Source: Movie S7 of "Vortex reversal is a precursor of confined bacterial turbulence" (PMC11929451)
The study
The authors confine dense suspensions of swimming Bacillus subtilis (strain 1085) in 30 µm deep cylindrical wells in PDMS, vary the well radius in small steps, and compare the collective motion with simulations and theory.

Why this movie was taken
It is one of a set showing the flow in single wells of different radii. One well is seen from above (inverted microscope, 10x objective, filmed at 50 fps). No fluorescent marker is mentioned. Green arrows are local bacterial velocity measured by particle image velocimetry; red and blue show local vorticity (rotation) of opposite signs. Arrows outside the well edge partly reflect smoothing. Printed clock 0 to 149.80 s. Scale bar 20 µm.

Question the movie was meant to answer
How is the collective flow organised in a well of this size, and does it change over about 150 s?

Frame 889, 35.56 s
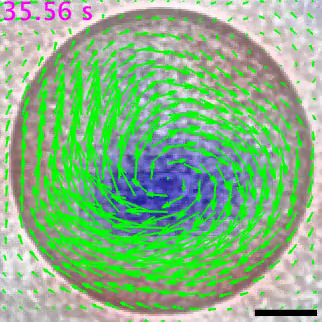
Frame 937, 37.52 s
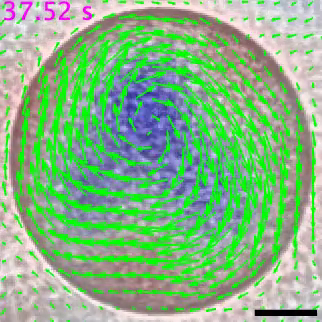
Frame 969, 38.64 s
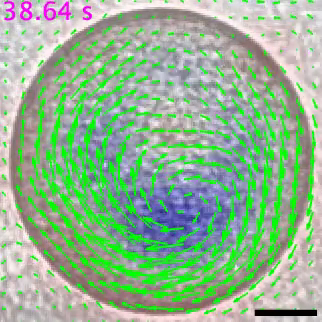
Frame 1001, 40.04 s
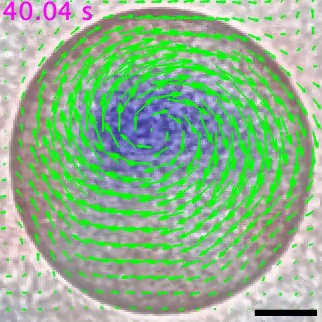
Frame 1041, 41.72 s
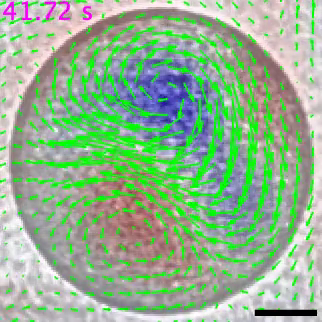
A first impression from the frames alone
The four-swirl layout acts like a fork: the diagonal pair that links through the centre sets the next rotation. Frames and notes show alternating swirls at 31.08, 109.20 and 126.28 s. Each time two diagonally opposite swirls of one sense joined through the middle and squeezed the other pair to the wall, giving clockwise, counterclockwise and clockwise vortices. At 126-128 s the earlier, stronger sense lost. Inference: the four-swirl state is a short-lived saddle between the two senses, and a small imbalance at the central stagnation point could decide the outcome.

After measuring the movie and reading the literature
Four-swirl moments only weakly foretell next rotation
In one well of swimming bacteria, the swirl sense holding the centre during brief four-swirl moments matched the net rotation 1-2 s later in 16 of 18 cases, but the match failed in two other wells (10 of 26 and 1 of 4), and 10 of this well's 17 reversals passed through no four-swirl moment.

Two facts go against the fork at once. Ten of this well's 17 reversals pass through no four-swirl state, no fewer than random windows would give. And the rule fails in the two other unstable wells counted, 10 of 26 and 1 of 4.

I recovered vorticity from the red/blue overlay, solved for the flow in the disk, and followed net spin and azimuthal modes. The recovered spin reproduces the shapes of the paper's traces for three other wells. The first 8 s of this movie are the six panels of Fig. 1G, R = 48.8 um, so the content is Movie S4 rather than S7.

Of the three named moments, those at 109 and 126 s are good four-swirl states. The one at 31 s is marginal, and its blue pair joins off-centre. Only the 126 s event reverses; at 31 and 109 s the earlier sense continues.

The movie holds 20 such events, typically lasting 0.56 s. At 1.12 s afterwards 9 of 19 are single vortices, 8 dipoles and 2 still four swirls; at 1.68 s dipoles lead, 12 to 7. The earlier sense is kept in 10 and lost in 9. This fits the paper's reported exchange between four and two vortices.

One part survives, in this well only. The sense of the patch spanning the centre agrees with mean spin 1-2 s later in 16 of 18 events, against 13 for spin at the link and 9 for spin before the event. It is stable to thresholds. But a patch at the centre is already net rotation: link and current spin agree in 13 of 18, and only five events separate them (link wins four). It was also the best of many predictors tried. Simple imbalance between the red and blue pairs did no better than current spin.

Cause is untested. The paper's three-mode term showed no predictive power at 0.28 s sampling. Torque from tilted swirls correlates weakly, is far too small and does not lead the change in this well. I did not measure the strain angle at the centre, and calling the state a saddle is inference.

Conclusion: the pulses are in the source paper; the link rule is a modest hint from one well, mostly explicable by persistence. Six searches showed no report of it, but the source was the only paper opened, and the image of its Fig. 2 was not viewed. The needed test is the full velocity data for the other wells near 48-49 um.

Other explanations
1. Persistence and part tautology: spin is correlated over about 4.5 s and link shares the sign of current spin in 13/18. For: pooled over wells, current spin 33/48 beats link 27/48 at 1.12 s. Against: in this well link 16/18 exceeds current spin 13/18, and past spin is 9/18. About 50% that it explains the whole link effect.
2. True saddle whose small imbalance chooses the sense. For: short visits, sense kept 10 / flipped 9, link 16/18. Against: frequent dipole exits, imbalance 10-14/19, pre-peak predictors 11-14/19, no repeat in two wells. About 15%.
3. The paper's three-mode term Re(A2 A1*^2) drives spin. Not seen: partial correlation -0.06 to 0.08, no significant lag in four wells; coarse sampling and noise could hide it. About 10%.
4. Chance or selection: one well, a post-hoc measure after many predictors. Against: stable to thresholds in this well. About 25%.
Rivals overlap and do not sum to 1.

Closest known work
PMC11929451 (opened; the source and the only paper opened): same well, same four-vortex pulses, mode amplitudes, three-mode reversal mechanism. Left as new: only the link-sign versus later-spin count, 16/18 in one well, unrepeated. PMC6203773, PMC8463610, PMC11481389 (not opened; abstract openings only): bacterial vortex lattices between pillars, active vortex crystals in generalized Toner-Tu theory, and bacterial turbulence across confinement heights; no single-well link test visible in those openings. Six literature searches showed no title or opening that reports such a test.

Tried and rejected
- Red/blue circulation and peak imbalance: 10-14/19, no better than current spin 13-15/19.
- The paper's three-mode term and the cubic torque from measured n=1 and n=2 flow: no predictive partial correlation in four wells.
- Reynolds torque from tilted swirls: weak correlation with spin change (partial |r| up to 0.30), but fitted slope 26-91 against the paper's lambda 1.69, torque about 1% of spin change, and in this well correlation with the preceding change (0.16) equals that with the following (0.15). At four-swirl peaks the n=2 torque has the right sign in 13/19 at 0.56 s but 8/19 at 1.68 s, and 15/27 in sm08. Not accepted as cause.
- Reversals enriched in four-swirl states: 41% against 32 +/- 11% in random windows; sm08 38% against 31 +/- 9%; not enriched.
- Pooling three wells: link 27/48 at 1.12 s, p=0.47.
- Simulation sm17 as control: panel circle not detected, abandoned. Whole-field sm03 not analysed: too coarse per well.
- Not run: full 50 fps velocity data, other wells of the same radius, direct strain angle at the centre.

